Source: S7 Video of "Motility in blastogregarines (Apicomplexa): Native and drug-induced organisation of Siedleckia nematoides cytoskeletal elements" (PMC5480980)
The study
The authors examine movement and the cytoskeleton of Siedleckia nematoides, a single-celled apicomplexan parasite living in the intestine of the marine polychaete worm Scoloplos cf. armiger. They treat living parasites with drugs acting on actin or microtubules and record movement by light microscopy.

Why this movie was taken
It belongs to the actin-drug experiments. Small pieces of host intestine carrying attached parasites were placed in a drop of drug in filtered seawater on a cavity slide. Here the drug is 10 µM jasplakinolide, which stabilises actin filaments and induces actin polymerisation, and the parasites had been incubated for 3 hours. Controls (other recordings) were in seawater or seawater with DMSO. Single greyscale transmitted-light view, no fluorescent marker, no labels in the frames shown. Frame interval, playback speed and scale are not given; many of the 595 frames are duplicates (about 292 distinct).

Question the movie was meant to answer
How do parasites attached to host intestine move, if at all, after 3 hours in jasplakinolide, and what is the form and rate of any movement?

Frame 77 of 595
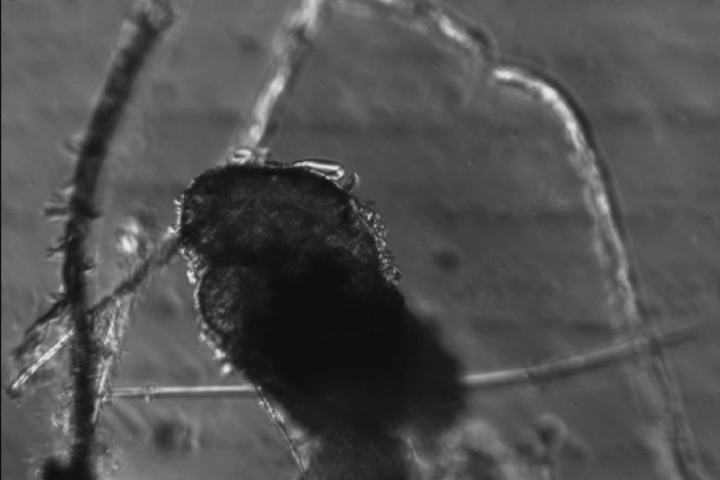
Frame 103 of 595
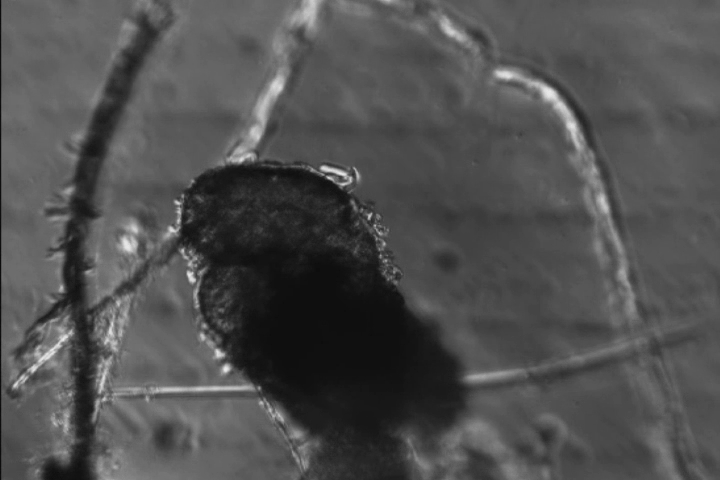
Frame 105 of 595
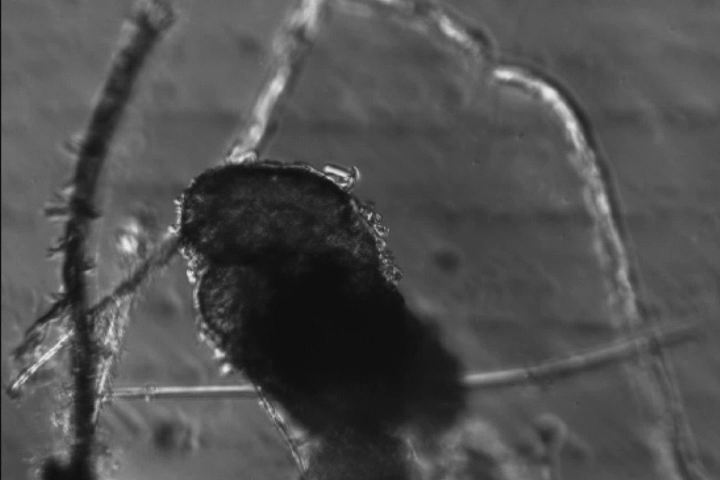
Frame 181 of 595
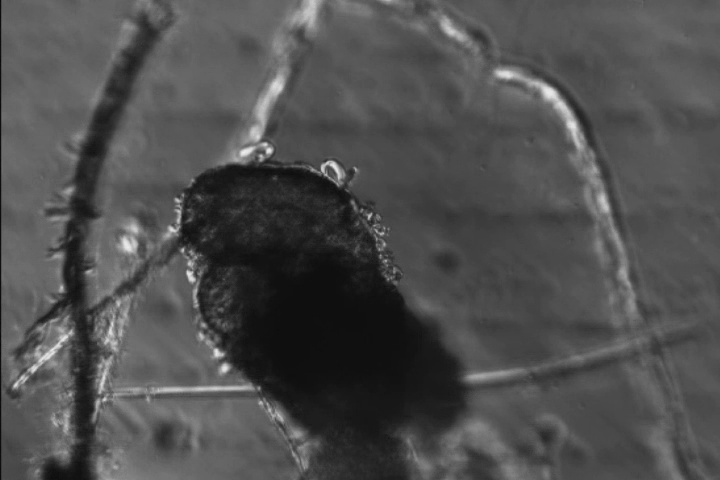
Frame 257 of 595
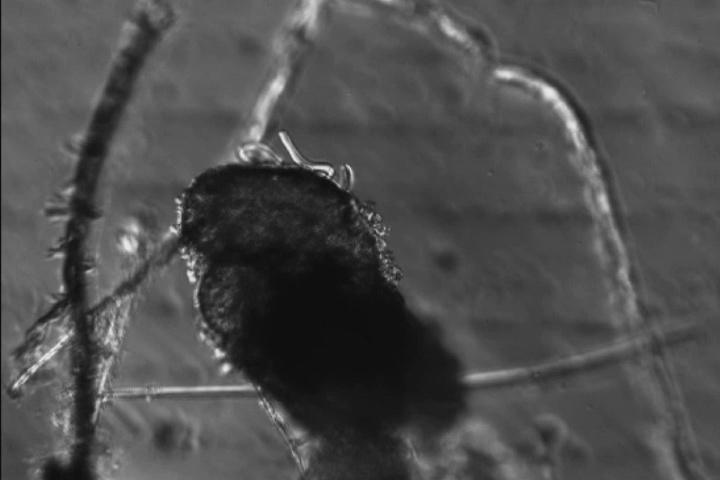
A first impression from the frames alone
Large, rhythmic whole-body bending persists after 3 h in 10 µM jasplakinolide, up to the last frame. Seen: both long cells repeatedly form hooks, loops, hairpins and extended limbs and reverse curvature, and they are still moving at frame 595. No cell stiffens, detaches or glides. Knowledge: jasplakinolide stabilises actin filaments and drains the monomer pool. Inference: the bending motor probably does not need fast actin turnover. It could be microtubule-based, or myosin could be working on stabilised filaments. Poor drug entry is the main alternative, and without a clock or a control in the same field, slowing cannot be judged.

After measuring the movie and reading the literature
Parasites keep bending slowly despite an actin-locking drug
Two of two long parasites filmed after three hours in a drug that locks actin filaments still bend their whole bodies over and over; the source paper already reports this, as a slowed stage on the way to a complete stop hours later.

The first reader saw two long blastogregarines bending through the whole clip after three hours in jasplakinolide. That is correct for 2 of 2 long cells. Both keep their attachment points and pass through the same shapes again and again. Each returns to itself after a little over 200 frames, about 2.8 cycles in all, while gut and water in the same field show no such return. Movement is still strong in the last 30 frames, and the clip is not a loop. Nothing detaches or glides in the frames viewed.

What is missing comes first for the mechanism: no actin test at three hours, no myosin inhibitor, no film of the same cells before the drug. The cause is therefore untested here.

Slowing is only weakly visible in the pixels. The control film has a clock and plays at 25 frames per second. If S7 plays at that rate, an assumption, its cycles last 8 to 9 s, against about 4 and 7 s for two control cells. The slower control is close to S7. The firm evidence is the authors' own count: Table 3 follows 10 µM jasplakinolide from 0.59 to 0.41 to 0.35 beats/s and then a complete stop by eight hours, with recovery on washing and no rigidity, against 0.51 in controls. The S7 caption says 'decreased motility'. The finding is in the source paper.

The inference that bending does not need fast actin turnover is partly supported. Movement survives for hours, but it is later lost, and the authors hold that polymerised actin matters alongside microtubules, the leading motor in their view. Total failure of drug entry is unlikely, given early speed changes, dose dependence and altered microtubule spacing. Partial engagement stays open, because phalloidin signal at this dose barely changed even at eight hours. The nearest other paper opened, on Gregarina, shows the same rise, fall and washable stop, but for gliding.

One detail is left. The paper calls the movement in this video spasmodic and irregular. The two cells instead repeat a one-way order of shapes, scoring 0.88 and 0.98 against 0.89 and 0.90 in two control cells. A wider contrast with cytochalasin D failed when more cells were scored: 5 of 6 late detached cells were near 0.5, but one was 0.83, and an early attached cell was 0.95. So only this holds: two treated cells in one clip kept a regular pattern. Filming the same attached cells before and during the drug, with a clock, would test whether pace and pattern separate.

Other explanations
Missing tests first: no actin staining or fractionation at 3 h, no myosin inhibitor, and no before/after film of the same cells exists in the material; none can be run here. 1) Incomplete drug engagement at 3 h, about 0.3 (total failure of entry about 0.07). For: phalloidin signal at 10 µM, 8 h, showed no or slight increase. Against: speed change within minutes, dose-dependent slowing and stop, stronger anti-actin label, microtubule-layer spacing 35.4 against 44.8 nm, wash-out recovery. The Fig 6 and Fig 8 data are from 8 h (6 h for the 30 µM dose), not 3 h. 2) Myosin on stabilised filaments, about 0.2. For: cortical myosin, early speed rise. Against: movement lasts for hours in cytochalasin D, which lowers F-actin staining. Compatible with rival 1. 3) Stress, temperature or DMSO, about 0.1. For: stressed cells move spasmodically. Against: controls, including DMSO by Methods, and more than 9 h of beating. 4) Passive motion by flow or gut movement, below 0.02: fixed attachment and 0 of 2 background regions periodic. 5) Looped or spliced clip, below 0.02.

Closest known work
PMC5480980 (source, opened): same finding, drug, dose and species, with rates; nothing in the core observation is left as new. PMC3849649 (opened): Gregarina gamonts in 5–30 µM jasplakinolide speed up, then slow and stop by 90–150 min, recovering on washing; same course, but gliding, in cells lacking subpellicular microtubules, and a faster stop. Left beyond these two: only the regular, one-way shape order in 2 S7 cells. PMC3188518 (abstract opening only): unstable actin filaments in Toxoplasma gliding; a different movement. PMC5669490 (abstract opening only): Selenidium, related bending movers; no drug test in the part read.

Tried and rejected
My first draft contrasted S7 with cytochalasin D, saying most S9 cells rock back and forth. With six regions scored instead of three and uniform settings, 1 of 6 was one-way (0.83, from few matches), one cell's score depended on settings (0.39 in a check, 0.58 raw and 0.20 on 66 matches after drift removal), and an attached cytochalasin D cell in S8 was one-way (0.95 raw, 0.98 filtered); the drug contrast is dropped. S5's region held out-of-focus cells and a scene change, so its score (0.58) is not interpreted. S6's high backward score (0.40) came from slow focus change: after drift removal it is 0.03, with 0.91 forward. Phase locking of the two neighbours: periods differ by about 5%, the right cell's shortens while the left's does not; not claimed. Fade-out within the clip: not seen. Absolute comparison with Table 3: not used, since the counting of a beat may differ.

